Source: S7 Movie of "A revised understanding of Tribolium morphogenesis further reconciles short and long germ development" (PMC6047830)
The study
The author uses live imaging, cell tracking and differential cell labelling in embryos of the beetle Tribolium castaneum to ask which blastoderm cells give rise to the embryo and which to the extraembryonic tissue called the amnion.

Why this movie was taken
It is one of a set of fate-mapping recordings in which small patches of nuclei were marked at different positions along the egg. mRNA for NLS-tdEos, a nuclear-localised photoconvertible fluorescent protein, was injected before the blastoderm stage. Unconverted protein is magenta; protein converted with a 405 nm laser at the final uniform blastoderm stage is cyan. Here the marked patch lies towards the posterior end of the egg. Filming began about 0.5-2 h after conversion, so the patch may already have shifted. Single panel, confocal maximum intensity projection of one egg hemisphere; anterior left, ventral side of the egg at the bottom. The printed clock runs from 0 to 47 h, about 10 min per frame (calculated from the frame count). Signal fades over time. No scale bar in the frames shown.

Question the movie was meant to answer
Where do the marked cells and their descendants go during development, and which tissue do they end up in?

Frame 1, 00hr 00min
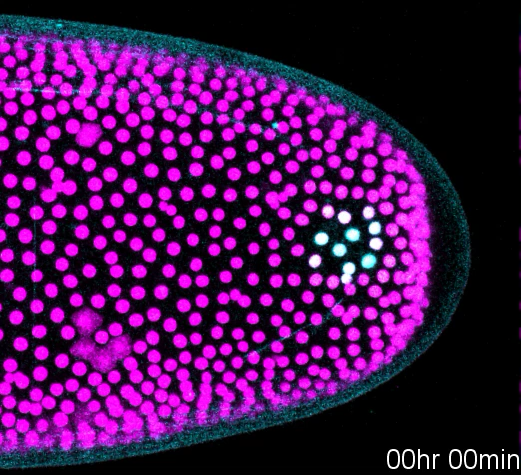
The Tribolium blastoderm is a single layer of nuclei, being enclosed into cells around this stage, wrapped around a yolk-filled interior. In other work, this sheet resolves into a serosa, with large, widely spaced nuclei, and a germ rudiment that condenses toward the ventral and posterior side. Tissue flow and folding at the posterior then carry cells inward and over the embryo, so a cell's position now need not predict its fate; the embryo/amnion boundary is especially hard to place. NLS-tdEos turns this into a lineage test: converted protein stays with a marked nucleus and is shared between its daughters, diluting as they divide and new unconverted protein is made.

Here the layer still looks uniform. Round, interphase-like nuclei of similar size cover the surface, with no obvious serosal class, fold or pit. The crowding at the egg's edges is mostly curvature compressed by projection. Larger diffuse signals among the surface nuclei are probably yolk nuclei or clusters beneath. About a dozen converted nuclei form a compact patch on the flank just short of the posterior pole; those at its rim retain more unconverted protein, as expected at the edge of the laser spot. The patch is cohesive, so any stretching, division or inward movement should be readable.

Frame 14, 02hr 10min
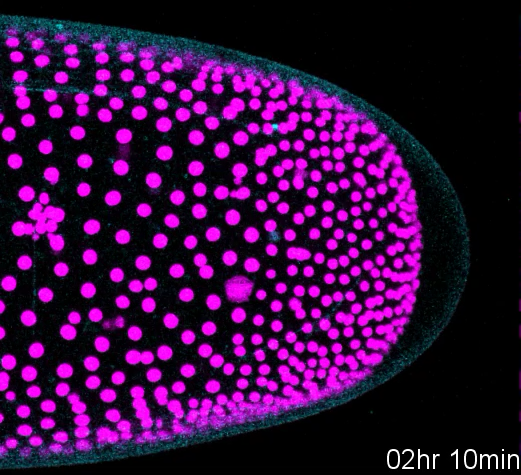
The blastoderm has gone through one more round of division and split into two populations, and the germ rudiment is now drawing posteriorly. Over the first hour mitosis spread from mid-egg and, from 0:30, also from the posterior pole; the two fronts met last on the flank just anterior to the marked patch. As nuclear envelopes broke down, NLS-tdEos spilled into the cytoplasm as diffuse clouds, then re-entered smaller, denser nuclei. The diffuse signals I called yolk nuclei were therefore probably the first cells entering this division. The anteriormost cells in view kept large nuclei, a sharp border that identifies them as presumptive serosa.

The marked cells divided between 0:30 and 1:00, pole-facing ones first, roughly doubling to a cohesive group, so they sit on the germ-rudiment side. Meanwhile the posterior surface pulled away from the eggshell, doubling the gap there by 1:40, and dented slightly at the marked group from 0:50 to 1:20. That fits the primitive pit, where pole cells are known to constrict and start the posterior fold (PMC6794076). The group shrank to the pole's rim by 1:50 and was gone at 2:00, probably into this fold or onto the hidden face. Serosal nuclei spread behind it. Embryo versus amnion remains open.

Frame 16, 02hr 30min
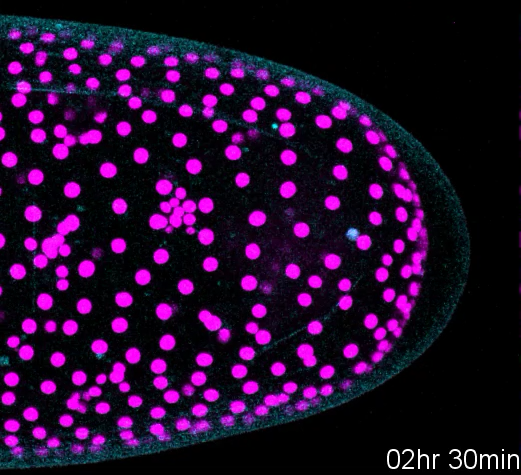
The serosa completes its sweep over the visible hemisphere as the germ rudiment leaves it. The border between wide-spaced serosal nuclei and dense rudiment nuclei crosses the posterior quarter of the egg in 20 min, and only a crowded rim remains at the pole. Dense nuclei also vanish from the ventral edge. A recognisable cluster of small nuclei rides posteriorly, faster in the second 10 min, while fixed marks on the egg's covering stay put, so the tissue moves inside a stationary egg.

I see no wave of serosal mitosis, so coverage probably comes from flow plus cell spreading and flattening. The rudiment has either rounded the pole to the hidden face or begun to sink beneath the serosa; faint deep haze fits the latter, but yolk could also cause it.

The marked group stays out of view. One nucleus with mixed converted and unconverted signal brightens while drifting more slowly than the surface nuclei, so it is probably a yolk nucleus or deep cell rather than a marked descendant in the sheet.

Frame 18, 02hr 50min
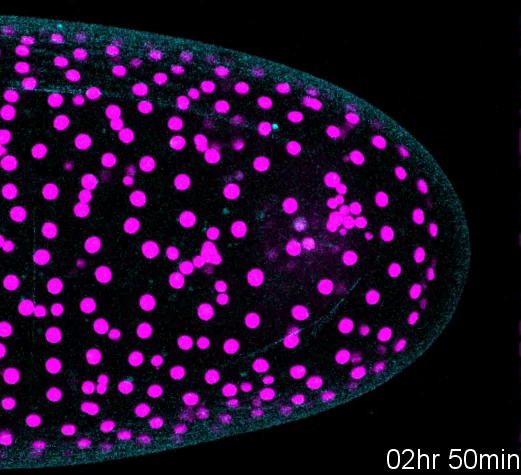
The serosa now covers the visible hemisphere to the posterior pole and is still flowing around it. The crowded rim of rudiment nuclei thins out within 10 min, and by 2:50 well-spaced, large nuclei line the pole. The group of small nuclei embedded in this sheet works as a tracer: it moves fast until 2:40, then slows toward the pole, while a second group farther anterior keeps a steady pace. Curvature probably explains part of that slowing. Surface mitosis still isn't evident, so spreading and flow remain the best account.

Deep haze behind the pole stays nearly in place as the serosa slides over it, and a few faint nuclei appear there, so a layer beneath is moving independently: yolk nuclei or internalising rudiment. I earlier treated a mixed-signal nucleus as one slowly drifting object; the bright 2:30 nucleus cannot be matched securely at 2:40, so a similar one at 2:50, farther anterior, could be another. Marked descendants remain unlocated, their fate open.

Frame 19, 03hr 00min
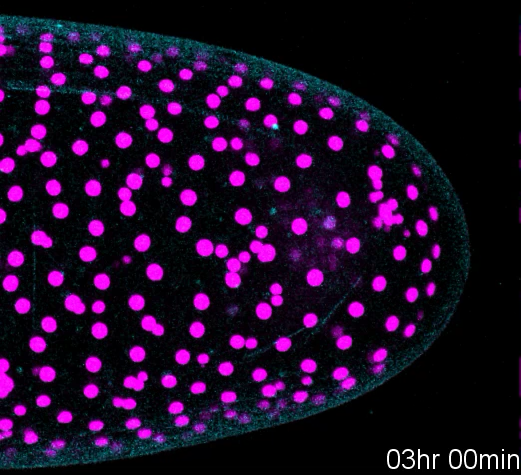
The serosa is still sliding posteriorly over the visible hemisphere, and it stretches slightly as it goes. Nuclei along the middle of this face advance by about one and a half nuclear spacings, somewhat farther mid-egg and more posteriorly than at the anterior limit of view, so neighbours draw apart along the egg's axis. Tissue along the dorsal margin moves at roughly half that pace, partly through curvature, and the ventral margin nearly keeps up. Nuclei stay round and intact, so this fits flattening cells drawn toward the pole, probably by the condensing rudiment or by the serosa's own spreading. The embedded cluster of small nuclei compacts as it nears the pole, partly through foreshortening.

Three dim nuclei beneath, at least two with mixed signal, move the same way at roughly half the speed; a serosal nucleus overtakes one of them. That corrects my picture of a nearly stationary deep layer: the haze stays, but its nuclei move. They are probably yolk nuclei dragged by flow, partly converted under the laser spot, though internalised rudiment cells remain possible. No marked group is recognisable, so its fate is unresolved.

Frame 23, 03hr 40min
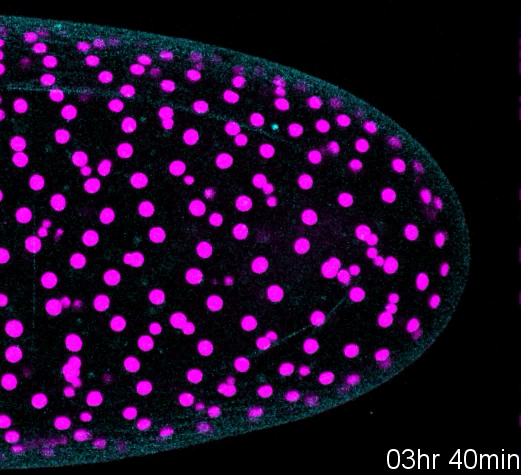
The serosa continues sliding posteriorly, but its flow is running down. Trackable nuclei move fastest in the first 10 min and cover only about a third of that distance in the last 10. The slowing reaches nuclei far anterior of the pole as well as the embedded cluster, so curvature alone cannot explain it. The pull from the condensing rudiment may be easing, or the spreading sheet may be meeting more resistance; both are guesses.

Between 3:20 and 3:30 the sheet also swings ventrally, then largely returns by 3:40, while marks on the egg's covering stay fixed. A dim nucleus beneath shares the swing, so sheet and underlying contents probably moved together, perhaps through a yolk contraction.

Small serosal nuclei persist beside large ones, with no clear mitotic wave. The mixed-signal haze near the pole fades, probably as its source moves deeper or away. No marked patch reappears, leaving its fate open.

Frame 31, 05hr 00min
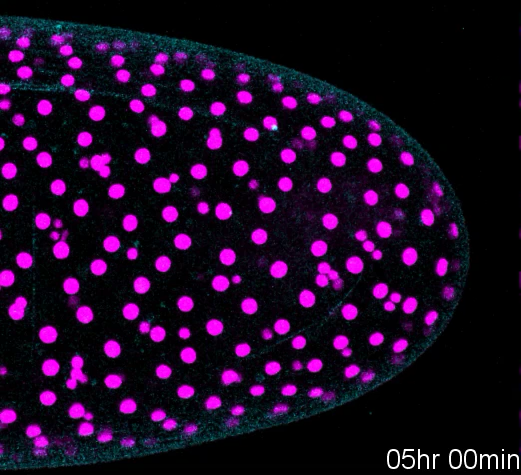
The egg's contents rock inside a fixed shell while the serosa, still creeping posteriorly, slides over a separate population beneath it. Serosal and small nuclei swing ventrally together by more than one nuclear spacing by 3:50, return by 4:00, swing again by 4:10 and return by 4:20. After a pause, a smaller swing peaks at 4:40 and only partly reverses by 5:00. Displacement is largest on the face and smaller toward the dorsal edge, as a roll about the long axis would give. The cause, perhaps yolk contraction, isn't shown, and ten-minute sampling may hide faster motion.

Large serosal nuclei overtake several small nuclei beside them. Near the pole, a large nucleus that began anterior to its small neighbours ends up posterior to them, while those neighbours stay put or slip slightly anteriorly. This corrects my view of the small nuclei as embedded tracers of the sheet: many are probably yolk nuclei or other cells just beneath it. A deeper mixed-signal nucleus also ends slightly farther anterior, hinting at weak return flow in the yolk.

Haze beneath the posterior serosa strengthens by 5:00, perhaps deeper embryonic tissue or yolk. No marked patch is recognisable, so its fate remains open.

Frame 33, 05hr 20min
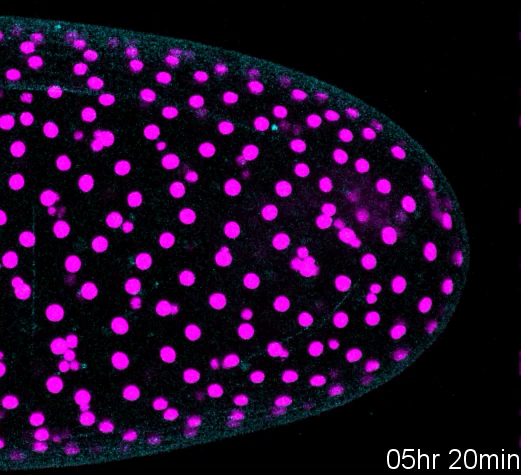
The serosa stops behaving as one sheet creeping toward the pole: it keeps swinging dorsally and, mainly after 5:10, its posterior part draws together. The dorsal motion continues the return from the ventral excursion at 4:40, and slows. Nuclei just anterior to the subpolar haze keep moving posteriorly, those between it and the pole reverse and move anteriorly, and dorsal ones follow the swing by only about half. The egg outline and a mark on its covering stay fixed, so this isn't stage movement. Nuclei remain intact, with no evident mitosis.

Small nuclei beneath share the dorsal swing but slip anteriorly relative to the sheet; one posterior cluster slides up against a large serosal nucleus, strengthening the case for a separate yolk-associated layer. The swing is probably another roll of the egg's contents, perhaps from relaxing yolk. The convergence could reflect local serosal contraction or a pull from below.

The haze brightens and dim nuclei become visible in it, so yolk or embryonic tissue may be nearing the surface. No converted patch is recognisable, leaving the marked cells' fate open.

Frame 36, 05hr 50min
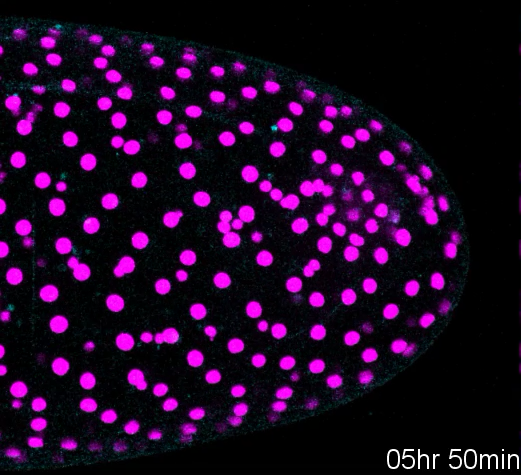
The yolk-associated nuclei surge anteriorly beneath a serosa that creeps the opposite way. They slip slightly by 5:30, jump roughly one serosal-nucleus spacing or more by 5:40, then drift a little posteriorly with the sheet. A mid-lateral cluster, a pair near the focus and a more ventral chain share the surge, while serosal nuclei above them move only slightly posteriorly and dorsally. That turns the earlier hint of return flow into a strong pulse, probably a contraction of the yolk or its surface.

The serosa meanwhile keeps converging on the haze near the pole. Nuclei anterior to it edge posteriorly and those nearer the pole move anteriorly, so a crowded patch of smaller nuclei forms by 5:50. Local serosal contraction, or its margin drawing together, would fit; nuclei surfacing from below may add to the crowding.

Faint mixed-signal nuclei lie in the haze and anteroventral to it. They could be partly converted yolk nuclei or marked descendants, but no cohesive patch identifies the lineage.

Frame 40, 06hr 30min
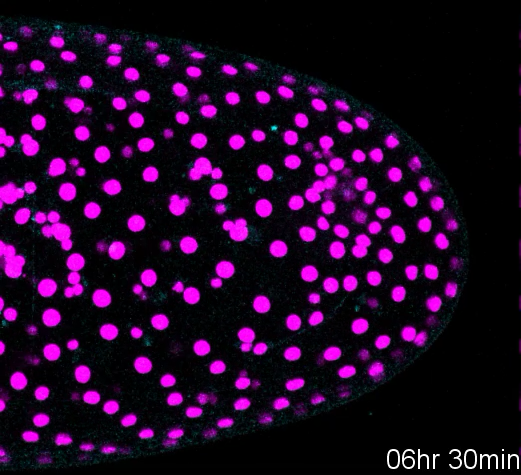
The yolk-associated nuclei make a second anterior surge, similar in size to the first and turned more dorsally. They barely shift by 6:00, jump well over one serosal-nucleus spacing by 6:10, then nearly stop; the mid-lateral cluster and the chain anterior to the haze both do this. Meanwhile other clumps enter from the anterior and move posteriorly, crowding the anterior mid-lateral region by 6:30. Opposing streams fit circulation or a contraction focus within the yolk better than bulk displacement of the egg contents. The clumps probably overlap serosal nuclei only in projection.

Above them, the serosa shears and stretches: dorsal nuclei advance posteriorly by about one nuclear diameter, while anteroventral ones drift slightly anteriorly. Around the subpolar haze it still converges, mainly as dorsal nuclei move ventrally by a nuclear diameter while pole nuclei edge anteriorly. The haze shrinks, as if its source is being covered or is sinking; closure of an opening in the serosa is a plausible guess. No mitotic wave or cohesive converted patch is visible, so lineage remains unresolved.

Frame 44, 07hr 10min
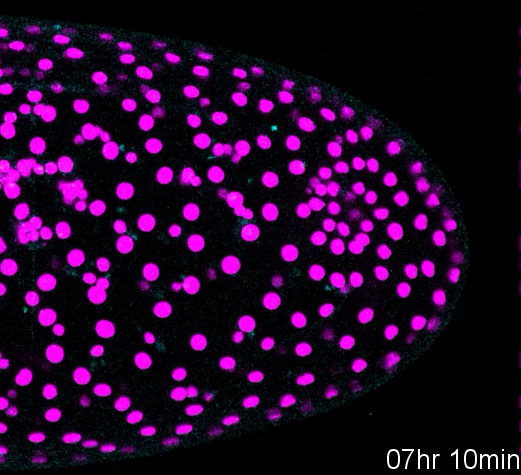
The yolk-associated nuclei reverse their earlier anterior surges. Until 7:00 most drift slowly, and the mid-lateral clusters still slip anteriorly relative to the serosa. By 7:10 they jump: those clusters move posteriorly by roughly half a serosal-nucleus spacing, with some dorsal motion, while the anterior clumps swing dorsally by up to most of a spacing. Small nuclei near the subpolar focus barely join in. Recurrent bursts in changing directions fit pulsatile contraction of the yolk or its surface better than one steady circulation.

The serosa doesn't share the jump. Its dorsal and mid-lateral nuclei creep posteriorly while anteroventral ones hardly advance, so the shear continues. Around the focus, ventral nuclei still move dorsally and dorsal ones ventrally, while those nearest the pole hardly advance. The crowded patch tightens and the haze within it dims, strengthening, but not proving, the idea of a closing serosal opening. Serosal nuclei remain intact, without evident mitosis. Faint converted specks form no cohesive nuclear patch, so the lineage stays unresolved.

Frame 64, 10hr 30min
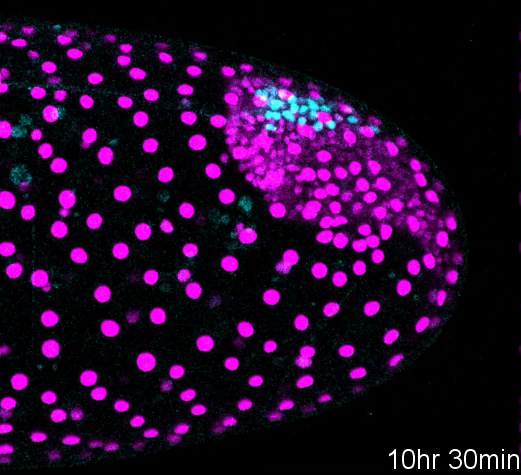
The germband now comes up against the serosa on the dorsal side, bringing the marked lineage back into view. Before this it shows only as a faint haze near the pole at 10:00; by 10:20 deeper haze spreads dorsally, with a weak converted glow in it, and by 10:30 a sharp-edged mass of small, packed nuclei reaches well anterior. Large serosal nuclei lie over it and shift little, and marks on the eggshell stay put. Elongation around the pole probably brought the tissue here, but so sudden an appearance fits tissue rising out of the yolk into view, perhaps pushed by a yolk contraction, better than sliding alone.

The converted nuclei form one cohesive dorsal group of roughly thirty or more near the leading end. They are small and crowded like their neighbours, placing them in the germ rudiment, not the serosa; the projection can't yet separate embryo from overlying amnion. Their strong conversion makes the earlier isolated mixed-signal nuclei more likely yolk nuclei than descendants.

Before this, the crowded serosal patch tightened, lost its haze and then held steady as the whole serosa stopped moving by about 7:20, supporting closure of the serosal opening. Yolk-associated clumps largely dispersed.

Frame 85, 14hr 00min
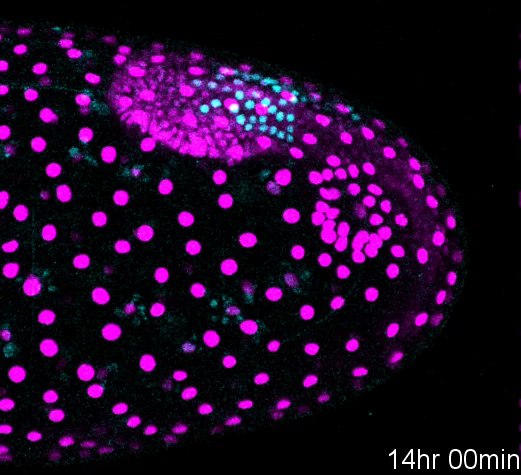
The germband keeps extending anteriorly along the dorsal side beneath the serosa, narrowing as it goes. Its tip slips back slightly by 10:50, jumps forward by about one serosal-nucleus spacing by 11:10, pauses, then advances steadily from about noon on the clock, so pulses, perhaps yolk contractions, are superimposed on elongation. From 12:20 its ventral-facing flank draws dorsally, leaving a blunt, dense-rimmed lobe joined to a faint band around the pole. The crowded serosal patch stays put as the germband leaves it, confirming that its large nuclei are serosal.

The marked cells no longer travel with the tip: unconverted tissue lengthens ahead of them. Their clump loosens by 12:20 into evenly spaced, rounder nuclei, and by 14:00 these overlie smaller, packed unconverted nuclei. About forty bright marked nuclei can be resolved from 12:30 on without further increase, so the spread looks like thinning rather than growth. That suggests a superficial, flattening layer in the amnion's position. Meanwhile the dense unconverted rim between them and the flank narrows. The rim is probably where this layer folds into the germband, and cells may be passing round it, so present position doesn't settle fate.

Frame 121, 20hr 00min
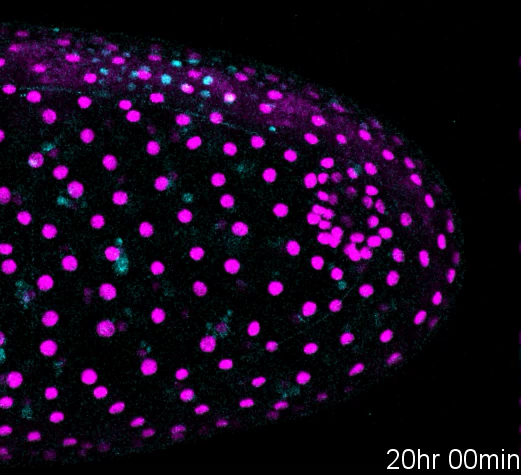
Cells of the superficial layer now appear to roll round the germband's ventral-facing edge, and marked cells go with them. Dense unconverted tissue separated the marked group from this edge by nearly two serosal-nucleus spacings at 12:30; the edge then withdraws dorsally much farther than the marked nuclei do, so by 15:50 they lie at it. Between 15:20 and 16:20 the nearest ones line up along the edge as a row of narrow nuclei. From 16:30 to 17:10 that row dims to a blurred band while its rounder, superficial neighbours stay bright. Companion recordings from this study show tracked nuclei of the same epithelium joining the embryo's layer across this edge, so depth after turning is the likeliest reading; rolling of the whole germband may add.

The germband elongates meanwhile under a nearly stationary serosa. Its tip hardly moves until 15:00, advances most by 17:00, then leaves the field by about 19:00. The remaining marked nuclei are drawn out along the same axis, and at 20:00 only the bright, widely spaced superficial ones stand out, consistent with a thinning amnion. My single flattening layer is therefore too simple: the marked group probably splits between embryo and amnion. Depth or fading could hide nuclei, so their loss doesn't show death.

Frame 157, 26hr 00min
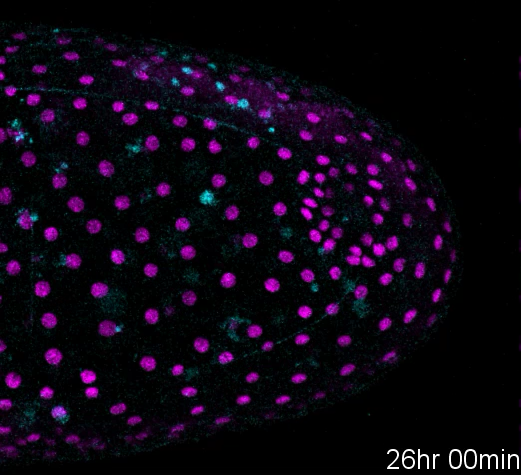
The germband has stopped elongating and now appears to shorten back toward the posterior under a serosa that stays almost in place. Its diffuse tissue signal, which ran anteriorly out of view along the dorsal margin at 20:00, clears there from about 23:00, and by 26:00 a visible end lies within the field. Known Tribolium development makes early germband retraction the likely cause, though rolling toward the hidden face could also remove the flank.

The brightest marked nuclei follow only slightly, by about a nuclear diameter or two; one that overlapped a serosal nucleus has slid out posteriorly by 25:00-26:00, confirming separate layers. They stay rounded, spaced and superficial, which favours amnion. More were distinguishable at 21:00 than at 20:00, so the sparse count I gave partly reflected visibility. Dimmer marked cells that may have entered the germband remain unresolved.

An irregular converted clump drifts posterodorsally past serosal nuclei, probably carried by yolk, and the crowded serosal patch loosens slightly.

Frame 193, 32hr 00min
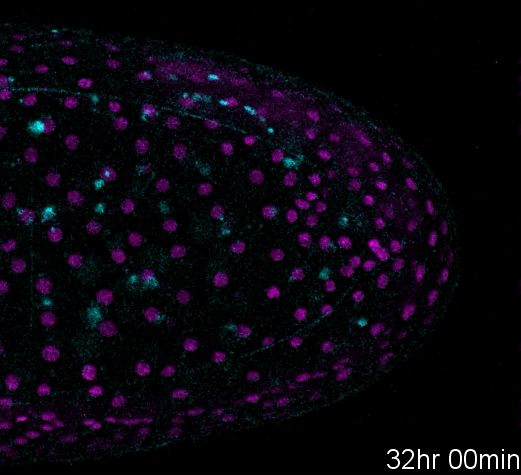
The germband's retraction nearly stalls, and the marked cells beside it change shape. The anterior end of the diffuse tissue signal shifts slightly posteriorly by 28:00, holds, then shortens a little more by 32:00. From about 28:00 the brightest converted nuclei stretch along the germband axis, and by 31:00-32:00 several lie end to end along its ventral-facing flank. Nearby serosal nuclei are less elongated, so curvature alone doesn't explain this. Stretching of a thin amnion where it joins the flank would fit, but marked cells at the embryo's own edge could look similar, so their rounded, superficial state at 26:00 was temporary.

Narrow, aligned unconverted nuclei also become prominent along the ventral margin from 30:00, probably another germband flank or amnion edge coming into view. The serosa drifts anteriorly by less than a nuclear diameter, while its crowded patch spreads, suggesting relaxing tension. Beneath it, one converted clump travels posterodorsally until about 29:00, consistent with yolk flow.

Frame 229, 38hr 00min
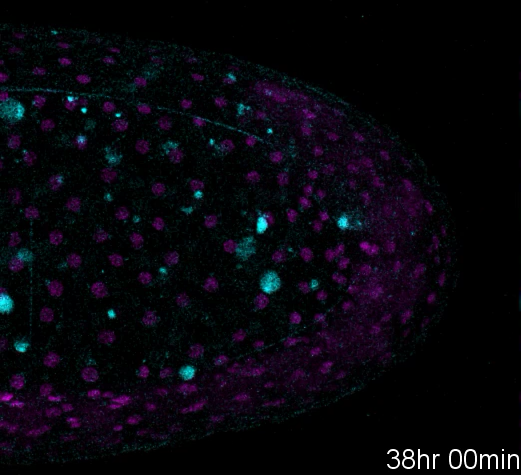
The germband resumes retracting after its pause, and faster than before: its dorsal end withdraws posteriorly in each hour, by several serosal-nucleus spacings in all. From about 35:00 its diffuse signal thickens around the pole and broadens along the ventral margin, joining into a continuous band by 37:00-38:00. Known retraction shortens and widens the germband, which fits, though some rolling into view may add. The ventral nuclei I left ambiguous therefore at least partly border embryo.

The brightest marked nuclei don't retract with it. They sat well behind the dorsal end at 32:00, shift little, and dwindle to a few specks at or just beyond it by 38:00, so the germband seems to slide past them. That favours amnion, but the specks can't be matched securely to nuclei; thinning, fading or death could explain the loss.

Large, round converted bodies brighten beneath a nearly stationary, fading serosa. Some drift anteriorly, so they are probably yolk-associated, displaced as the germband returns, rather than descendants.

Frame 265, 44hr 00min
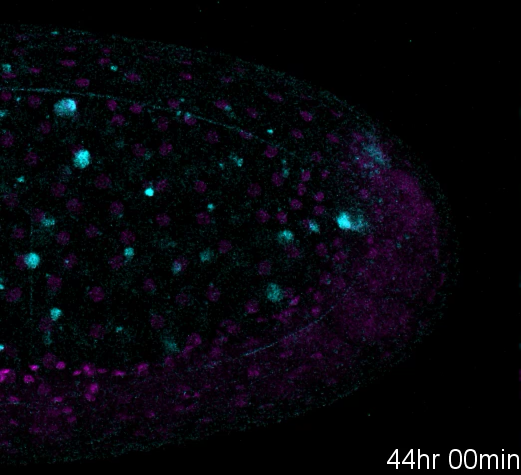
The germband keeps retracting and now brings converted signal back with its end. The dense dorsal end withdraws from the dorsal flank almost to the pole, still retreating each hour from 42:00. A blurred, faintly streaky converted patch appears there by 42:00 and stays against the end through 44:00. This revises my view that the marked cells are simply left behind: some of the lineage probably travels with the embryo's end. The patch lies at the edge of the dense tissue, so it could be amnion gathered where it joins the embryo, or terminal embryonic cells seen at depth; no separate nuclei decide this.

Ventrally, bright unconverted nuclei line up from about 41:00 as the germband's flank moves dorsally, fitting widening during retraction, perhaps with rolling.

Several large converted bodies now drift posteriorly, though one then slips back, so yolk may be filling vacated space. The fading serosa stays nearly in place, with no sign of rupture.

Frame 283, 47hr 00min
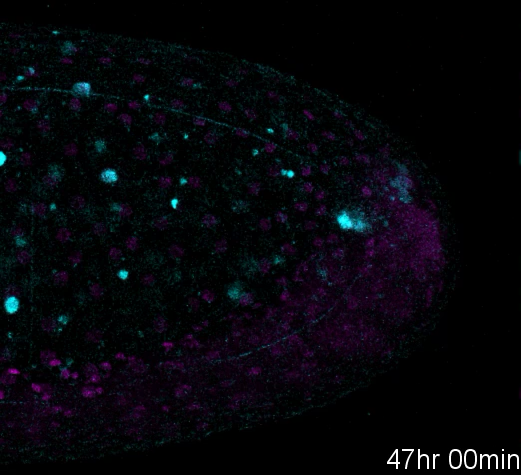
The germband is finishing retraction: its dorsal end still draws into the pole over three hours, by about one serosal-nucleus spacing, but ever more slowly, at roughly half its earlier pace by the last ninety minutes. Its ventral flank broadens dorsally near the posterior, as expected for tissue that shortens and widens, though rolling could add to this.

The blurred converted patch moves with that end at every step, without lagging behind, and keeps its place just beyond the dense unconverted tissue. This strengthens its physical coupling to the embryo without saying which tissue it is: the cells are either terminal or edge embryonic cells, or amnion attached and gathered there. Without resolvable nuclei, and with withdrawal of the membranes and dorsal closure not reached, the patch can't settle fate, and a mixed one remains possible.

One bright converted clump just anterior to the end barely moves as the patch withdraws, so it is probably held in yolk or debris. Other converted bodies diverge, some drifting anteriorly and others posteriorly, and one swings ventrally and partly back, fitting local yolk circulation. The serosa remains intact and nearly stationary.

